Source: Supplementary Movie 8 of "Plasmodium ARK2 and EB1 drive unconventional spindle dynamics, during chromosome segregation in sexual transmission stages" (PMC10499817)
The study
The authors work with the rodent malaria parasite Plasmodium berghei and ask what the Aurora-related kinase ARK2 does in the stages that develop in the mosquito. They use tagged proteins, and parasites in which the ark2 promoter is replaced by the clag promoter, which is not transcribed in gametocytes (Pclag-ark2).

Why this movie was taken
It is one of a pair testing the motility of ookinetes, the elongated, 'banana-shaped' stage that develops from the zygote; this one shows Pclag-ark2, and the companion movie shows the WT-GFP control. Ookinetes from 24 h cultures were mixed with an equal volume of Matrigel, sealed under a coverslip and left to set. A field containing an ookinete was filmed by differential interference contrast (grey, single panel, no fluorescent marker) with a ×63 objective. The methods give one frame every 5 s for 100 cycles; the file has more distinct frames than that, so its exact timing is uncertain. No clock is printed; the white scale bar has no printed length.

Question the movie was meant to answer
What is the motility of an ookinete with reduced ark2 expression in Matrigel, for comparison with the control?

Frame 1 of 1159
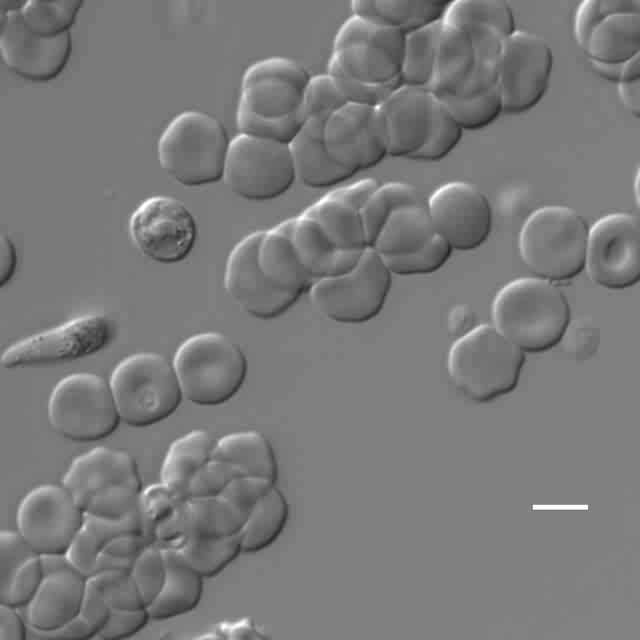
The ookinete is the motile, invasive stage of the malaria parasite, which in the mosquito must cross the midgut wall before forming an oocyst. It grows out of the zygote and is held in shape by subpellicular microtubules and the inner membrane complex beneath its plasma membrane. From other work, its apical end secretes adhesins such as CTRP, and an actin-myosin motor in the pellicle drives them rearward, so the anchored cell glides forward, often along a corkscrew path in Matrigel. ARK2 works with EB1 at spindle microtubules; silencing ark2 in the sexual stages tests whether the ookinetes that do form can still glide.

Here one parasite has reached an elongated, polarised form, lying beside a row of three red cells. It tapers to a smooth, narrow end, while its broader end holds coarse granules, probably including haemozoin inherited from the blood stage. That end blurs, so the cell probably tilts through the gel. The narrow end may be apical, as in the zygote's outgrowth, but direction of travel must decide. The round, granular cell nearby is probably an unconverted female gamete or zygote. The clumped mouse red cells are passive landmarks, against which gliding can be told from drift. One frame cannot show motility.

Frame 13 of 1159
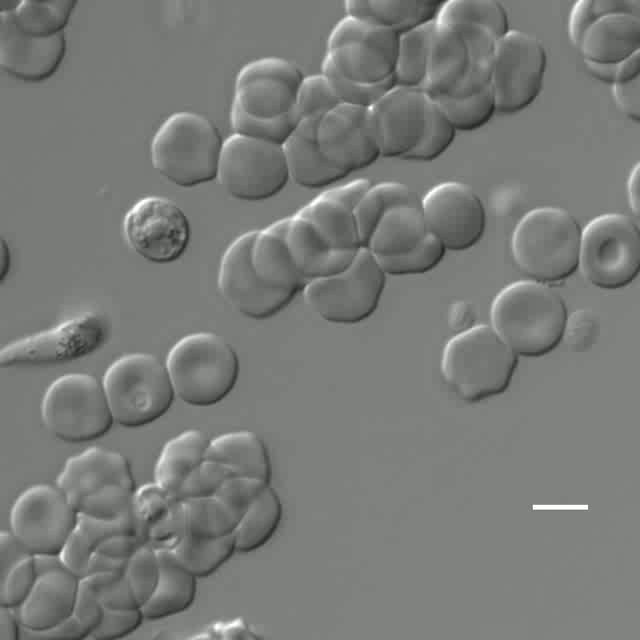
The ookinete shows no clear gliding yet, but it may be turning about its long axis. Nearly all the cells, including the row of red cells and the round parasite, are carried together in one direction by about a tenth of a red-cell diameter, which is bulk drift of the gel or stage. The ookinete goes broadly with them, so its displacement cannot be credited to its motor, and its narrow end now leaves the field, hiding any advance of that tip.

Within the parasite, the granules in the broad half are regrouped and the shoulder above the narrow part is more pronounced. In a corkscrewing ookinete, rotation would bring a different face into view. Flexing or a small change of tilt or focus could do the same, so rotation is only a guess. One red cell in the distant pair shifts against its neighbour, so single red cells are imperfect landmarks; those moving together are safer. Polarity and any effect of reduced ARK2 remain open.

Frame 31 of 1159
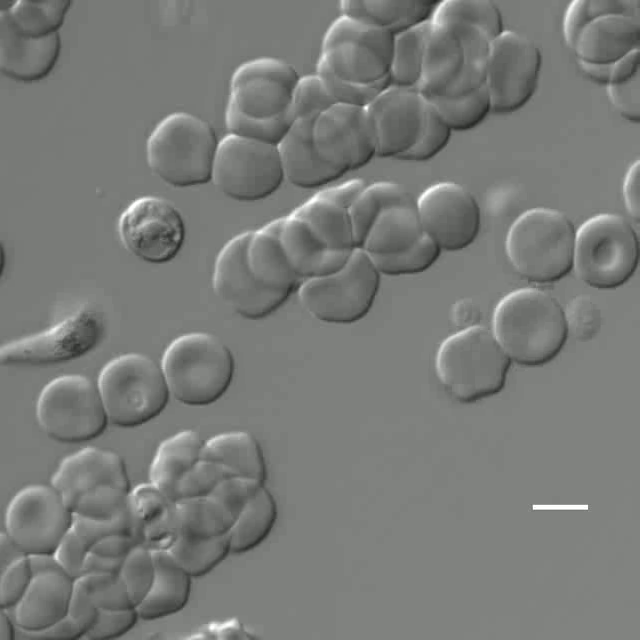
The ookinete still makes almost no forward progress, but its body is changing in a way that drift does not explain. Along the drift, its broad end shifts by about the same small amount as the adjacent row of red cells and the round parasite, so that displacement is again passive. At right angles to it, however, the front edge of the broad end creeps away from the row by roughly 0.06 of a red-cell diameter, which could be slow advance or a change of tilt. Meanwhile the granules draw into a more compact patch along one flank, the opposite flank looks smoother, and the broad end angles away more sharply from the narrow part.

This second change of face strengthens the idea of slow rotation about the long axis, probably driven by the pellicular motor, though flexing or a changing tilt would look similar. With its narrow tip out of view, movement at that end cannot be followed.

In the distant pair, one red cell slides against its neighbour while the small bodies beside it shift too, so the medium there still yields locally. Reduced ARK2 cannot yet be linked to any motility effect.

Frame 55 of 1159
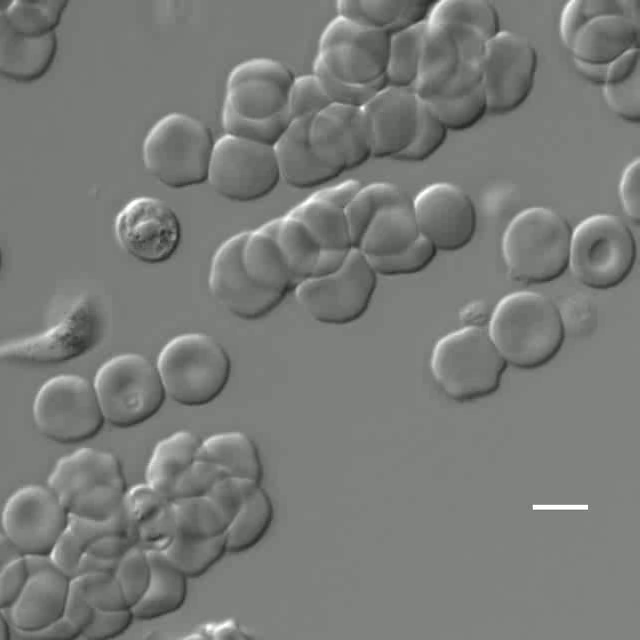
The ookinete keeps changing its posture, and its broad end is slowly extending into the gel. That granular end reaches about 0.15 of a red-cell diameter farther from the row of red cells, in small, even steps, so the gentle angle with the narrow part becomes a distinct elbow; its far edge blurs further as it leaves the focal plane. The neighbouring red cells shift together by only a few per cent of a cell diameter, mostly at right angles to this movement, and keep their arrangement, so drift cannot produce it.

The steady creep could be the start of gliding with the broad end in front. A curved cell rotating about its long axis would also show more of its curve as it turned, and active flexing or pivoting about an anchored narrow part remains possible. Either way, probably some motor activity persists despite reduced ARK2, but the hidden narrow tip leaves both net travel and polarity open.

In the distant pair, a small body moves and deforms against the red cells, so the medium there continues to yield locally.

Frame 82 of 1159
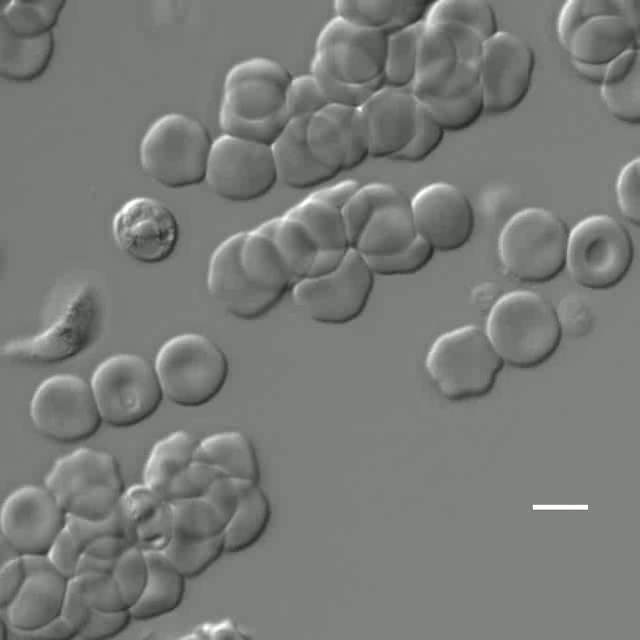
The ookinete's slow creep continues, and it now looks more like movement through the gel with the broad, granular end in front. That end reaches nearly a fifth of a red-cell diameter farther from the row of red cells and looks more pointed, while those cells and the round parasite drift together by only a few per cent of a diameter along the other axis of the field. The narrow end does not follow that drift: it looks shorter and blunter and seems to draw back into view at the field edge, as a trailing end would.

If this holds, the broad end is probably apical, against my first suggestion, and the pellicular motor is pulling the curved body around its elbow. The elbow itself hardly moves, however, so flexing, or rotation that foreshortens the narrow part, could still explain much of the change. The granules remain concentrated on the flank facing the red cells. Slow activity therefore probably continues with reduced ARK2, but sustained gliding is not yet shown.

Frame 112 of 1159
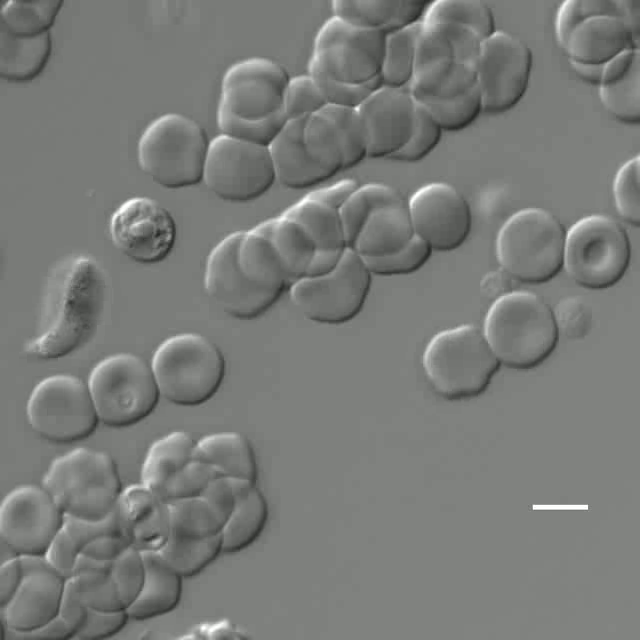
The ookinete is now gliding, with its broad, granular end in front. That end advances by roughly 0.4 of a red-cell diameter, while the narrow end follows by about as much, fully into the field. The nearby red cells shift only a few per cent of a diameter the opposite way, so drift cannot carry the parasite. Both ends progress along the body's curve, which foreshortening alone would not produce.

The bend stays almost fixed beside the row of red cells while the granules shift forward and spread along the body. My earlier doubt about the stationary elbow now looks wrong: a cell following a curved track would pass through such a bend. Its front also sharpens, suggesting a change of depth or tilt, as in corkscrew gliding. Probably, adhesins anchored to the gel are being driven rearward, with the leading end apical, contrary to my first suggestion. Reduced ARK2 has therefore not abolished motility here; comparing its speed needs the control.

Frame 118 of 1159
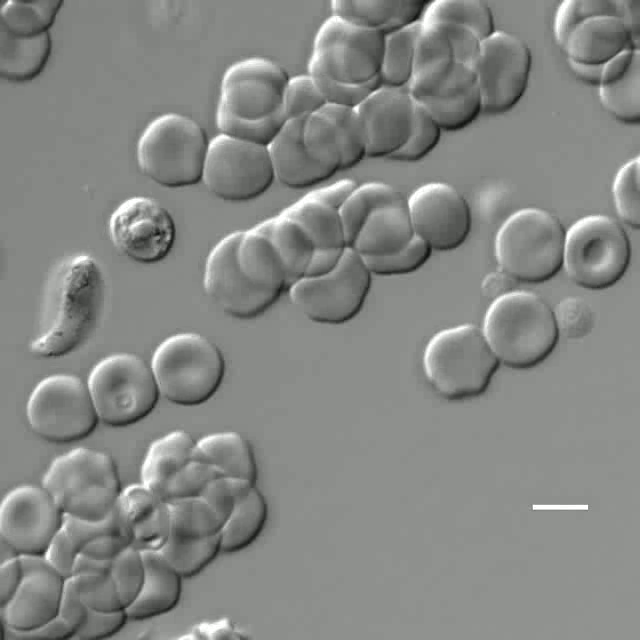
The ookinete is still creeping forward, but over this short interval its rear advances more clearly than its front. The narrow trailing end draws in along the body's curve by a little under a tenth of a red-cell diameter, while the neighbouring red cells barely move, so drift does not explain it. The broad, granular front gains only about 0.03 of a diameter, less than half its recent step. Steady gliding would carry both ends equally, so the body is probably shortening in projection as it tilts or rolls, or flexing while the front is held by the gel; a brief slowing at the front is also possible.

The granules look denser toward the front and the waist narrower, which fits a further turn about the long axis. However, the whole field is brighter and higher in contrast here, so every granule and small body stands out more strongly, and that part is weak evidence for rotation. The rear's following motion still supports the broad end leading; the effect of reduced ARK2 on speed remains unmeasured.

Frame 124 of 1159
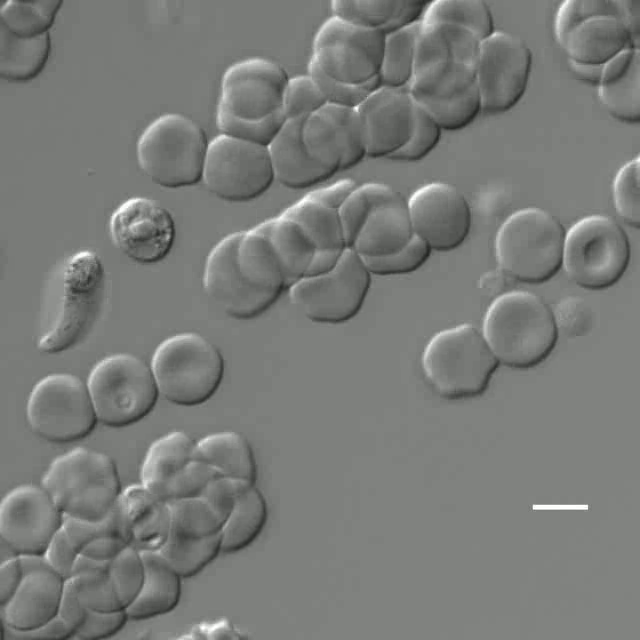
The ookinete is gliding forward again at both ends, so the slowing at its front was brief. The broad leading end advances by about 0.06 of a red-cell diameter and the narrow rear draws in by about twice that, while the neighbouring red cells and the round parasite stay almost in place. The rear loses its hooked bend as it comes into line, as expected of a body following its front along a curved track.

The granules, until now strung along the front half, appear as a compact cluster in a rounded leading end, with a smoother body behind. Off-centre granules would regroup this way if the parasite rolled, which fits corkscrew gliding. The brightness and contrast of the field return to what they were before the previous frame, so the comparison of granules is safer with those earlier frames, and the regrouping still stands out against them. The red cells keep their slow drift, so nothing points to a long unseen gap. Motility clearly persists with reduced ARK2.

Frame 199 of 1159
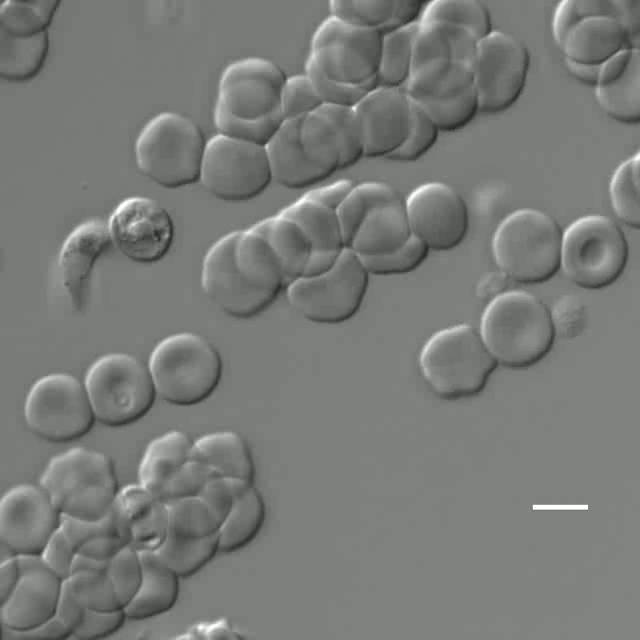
The ookinete is gliding forward and rolling as it goes, which is the best evidence so far for a corkscrew path. Its front advances by about half a red-cell diameter to the edge of the round parasite, and its rear follows by somewhat more, faster at first than later. The red cells drift together by only a few per cent of a diameter.

The body's curve reverses: it straightens while its rear blurs out of focus, then bows the opposite way. A fixed, banana-shaped cell rolling about half a turn would do this, its curve pointing through the depth of the gel midway; active flexing is possible too.

A smoother, tapering front now extends ahead of the granules, so the rounded, granular end I described earlier was probably foreshortened, with the apical tip tilted out of view. The round parasite is not pushed aside, so they may only overlap at different depths. With reduced ARK2, forward gliding and probably rotation both persist.

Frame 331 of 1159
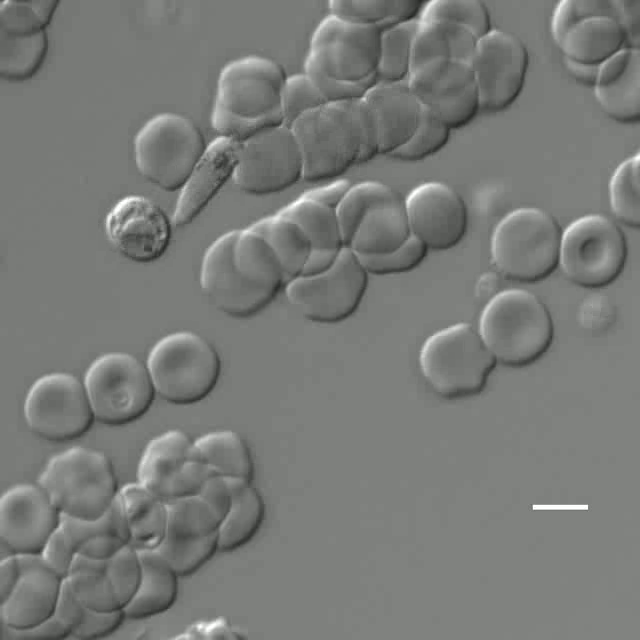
The ookinete is gliding strongly now, pushing past other cells rather than moving only through open gel. It first stalls with its front against the round parasite, then passes beneath or behind it. Its granular front emerges on the far side and wedges between a single red cell and the clump. The front gains a little over two red-cell diameters and the rear almost two, nearly all in the later part of the interval, while the row of three red cells barely shifts.

As the ookinete passes, the round parasite is pushed aside by about 0.4 of a red-cell diameter in an abrupt step, deforms and reorients, then largely returns, as elastic gel would allow. They therefore interact mechanically, contrary to my suggestion of mere overlap. The clump's nearest red cell is shoved about half a diameter, shifting its neighbours.

The body now looks straight, through rolling or confinement. The pellicular motor probably still delivers substantial force and traction despite reduced ARK2, which fits ARK2's spindle role.

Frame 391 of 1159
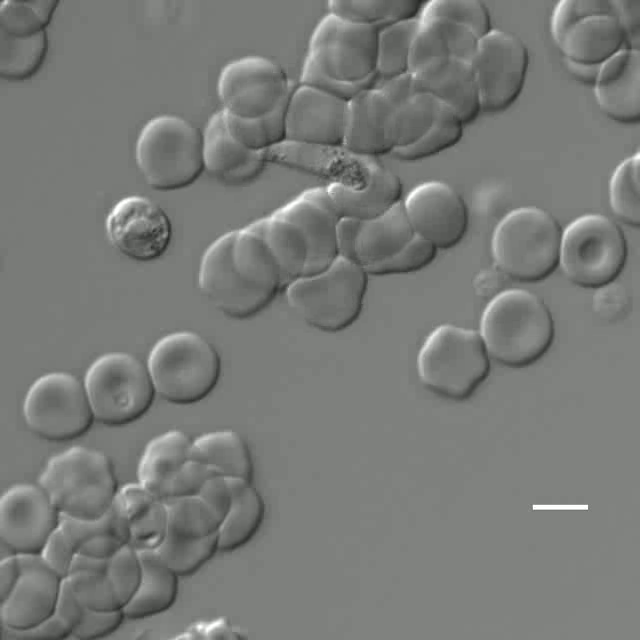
The ookinete is driving steadily along the underside of the upper red-cell clump and into the gap between the two clumps. Its granular front gains about two red-cell diameters and its rear somewhat less, without the earlier stall, while the row of three and the round parasite stay put. Its path turns sharply, and the body bends and then comes into line along the clump, so neighbouring cells probably help to steer it; rolling could add to this.

The pellicular motor evidently pushes against real resistance. The clump's edge cells are displaced, and one red cell is squeezed out and ends up folded around the parasite's front, pressing on and deforming cells of the lower clump. This looks like indentation, not entry. Behind, a red cell is drawn out toward the passing rear, then rounds up, suggesting transient adhesion, or simply relaxation into vacated space. Sustained, forceful gliding therefore persists with reduced ARK2, though only the control can show whether it is slower.

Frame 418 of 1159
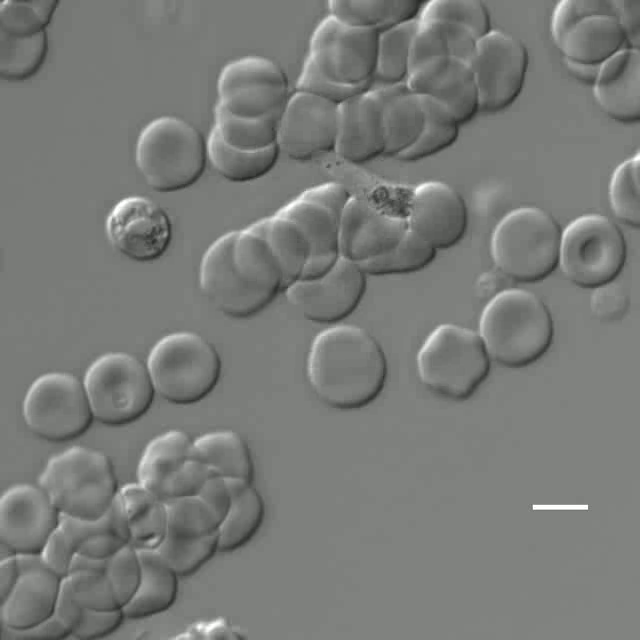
The ookinete keeps driving into the lower clump, and its thrust is passed from red cell to red cell until one is ejected. Its rear gains a little under one red-cell diameter and its granular front somewhat less. The red cell folded around the front is pushed inward. A second red cell is squeezed through a narrow gap and takes the place of the outermost cell, which is driven out by a little over a diameter and rounds up.

The outermost cell moves in growing steps, the largest as the second cell clears the gap. The parasite's own steps stay much more even, between about 0.17 and 0.21 of a diameter. The late lunge therefore probably belongs to the red cells, as elastic load is released, rather than to a surge by the parasite. The parasite shows no real pause: by the end its granules have just come up against a single red cell that has hardly moved. Its tip may lie beneath that cell.

The folded cell spreads again, supporting indentation over entry, and the upper clump relaxes behind the rear. Despite reduced ARK2, the pellicular motor probably still delivers substantial force, without visibly losing pace against this load.

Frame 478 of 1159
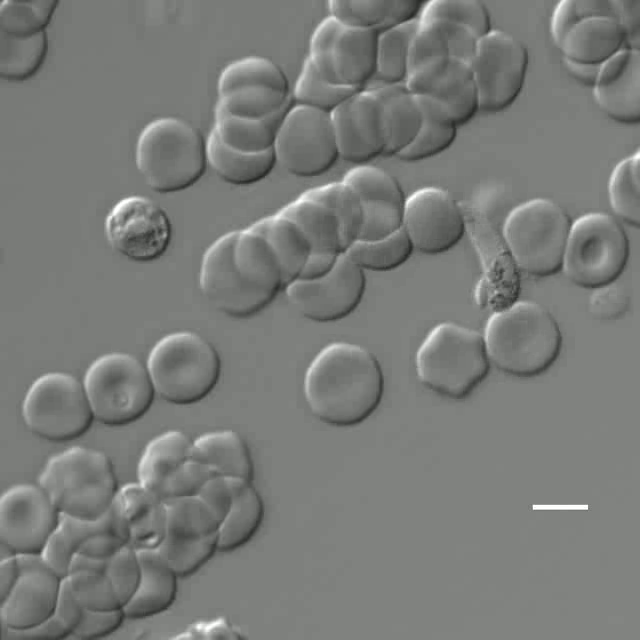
The ookinete slips past the single red cell without stopping and keeps gliding, so this neighbour deflects it rather than blocks it. Its granular front slides over the margin of that cell and shoves it aside by about half a diameter; the cell then eases most of the way back as the rear draws out of the clump. The front ends about two red-cell diameters from where it was and the rear about two and a half, the front by a longer, curving route.

The parasite then turns by roughly a right angle toward the gap beside another pair of red cells, one of them deeply dimpled. Its body starts to arc before clear contact with that pair, so its own curvature, perhaps with rolling, probably contributes as well as steering by neighbours. It dents and shoves the nearer cell of the pair, which rounds up again as the front passes, then squeezes a small body aside and pushes the next red cell slightly; this one is the rounder member of the distant pair noted earlier.

Behind it, the folded red cell springs open and the clump's cells restack, so the deformation was elastic indentation with no sign of invasion, as expected of a mosquito stage. Traction and turning thus persist with reduced ARK2.

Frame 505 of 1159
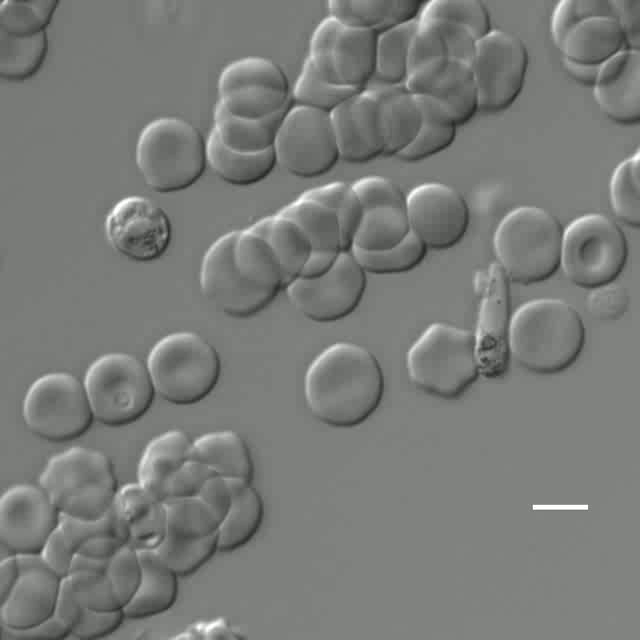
The ookinete keeps gliding at a fairly even pace and forces itself between the next red cell and its crenated neighbour, which had been touching. Both its ends advance by about one red-cell diameter with little change in body length, while the row of three stays put, so this is travel rather than stretching or tilting. The tip first dents the rounder cell, then pushes it aside by about a third of a diameter; the crenated cell yields less and flattens where they touch.

The small body on the parasite's flank is telling: it starts beside the granular front and ends beside the rear, yet barely moves relative to the gel. The parasite is sliding past it, as expected when surface contacts are passed rearward by the pellicular motor, though the body may simply be held in the gel. Behind, the pair's nearer cell eases into the vacated track. The granules regroup and the body straightens, which could reflect modest rolling. Reduced ARK2 still leaves sustained traction here.

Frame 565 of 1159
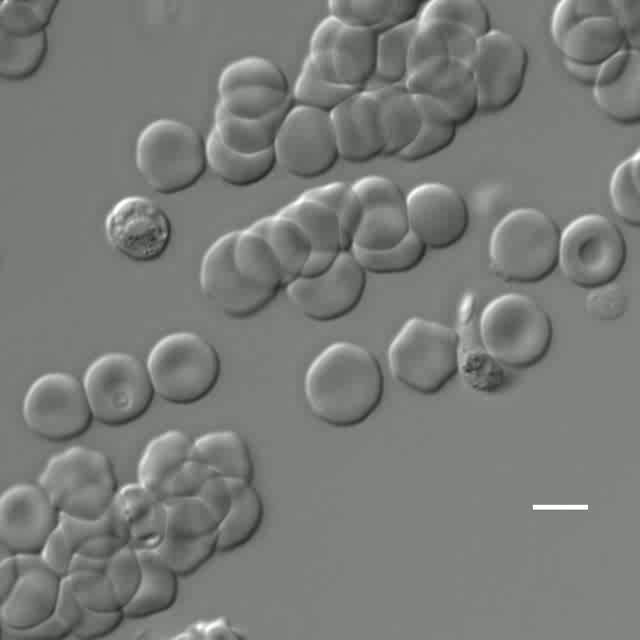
The ookinete's front is slowing while its rear keeps closing up, so it is probably pitching through the gel's depth as well as gliding. The granular front gains about a quarter of a red-cell diameter, mostly early, then nearly stops; the rear draws in by about half a diameter. The granules spread into a broad, rounded cluster beside a growing blurred shadow, as expected if the front tilts out of the focal plane. Corkscrew rolling could do this, though flexing is possible.

The flanking red cells shift the same way: the crenated one moves aside by about a quarter of a diameter, and the rounder one follows the parasite by nearly half, narrowing the gap around its slimmer rear. That fits elastic recoil, perhaps with sideways thrust or adhesion.

The small body, which I thought held in the gel, now seems to move with the rear. Material carried backward and retained there would fit rearward capping, but the parasite's own refocused tail could look similar. Despite reduced ARK2, activity continues.

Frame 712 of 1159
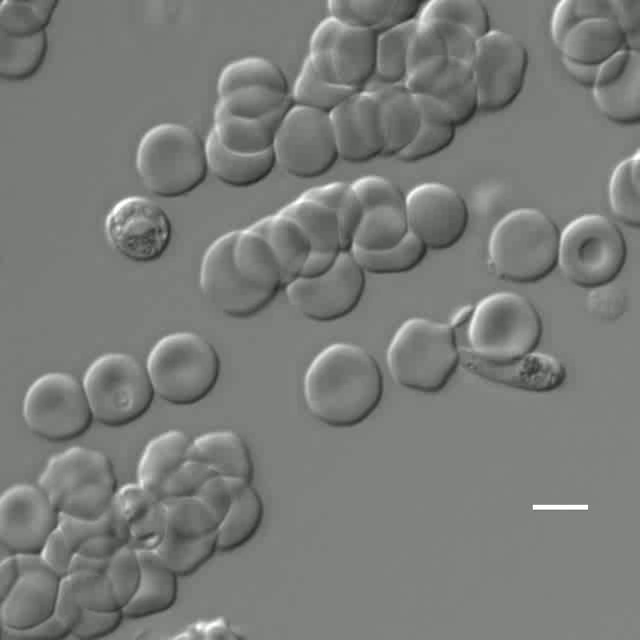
The ookinete turns under the rounder red cell and glides out along its far margin, so the slowing at its front was only a pause. The granular front at first barely advances and blurs, then swings through almost a right angle and gains nearly one red-cell diameter, mostly late. Its whole body then lies in focus, tapered behind, with a smooth cap ahead of the granules. That supports pitching through the gel, probably as part of a corkscrew turn; part of the final sharpening may be refocusing.

The path hugs the red cell, which may help steer the curved parasite. That cell slips about a sixth of a diameter toward its crenated neighbour, closing the vacated track, probably by elastic recoil.

The small body stays in the gap as the rear pulls clear, so it is probably not the tail, as I had allowed. It may be debris or shed material; a fine line toward the rear could be a tether or the neighbour's edge. Directional motility persists with reduced ARK2.

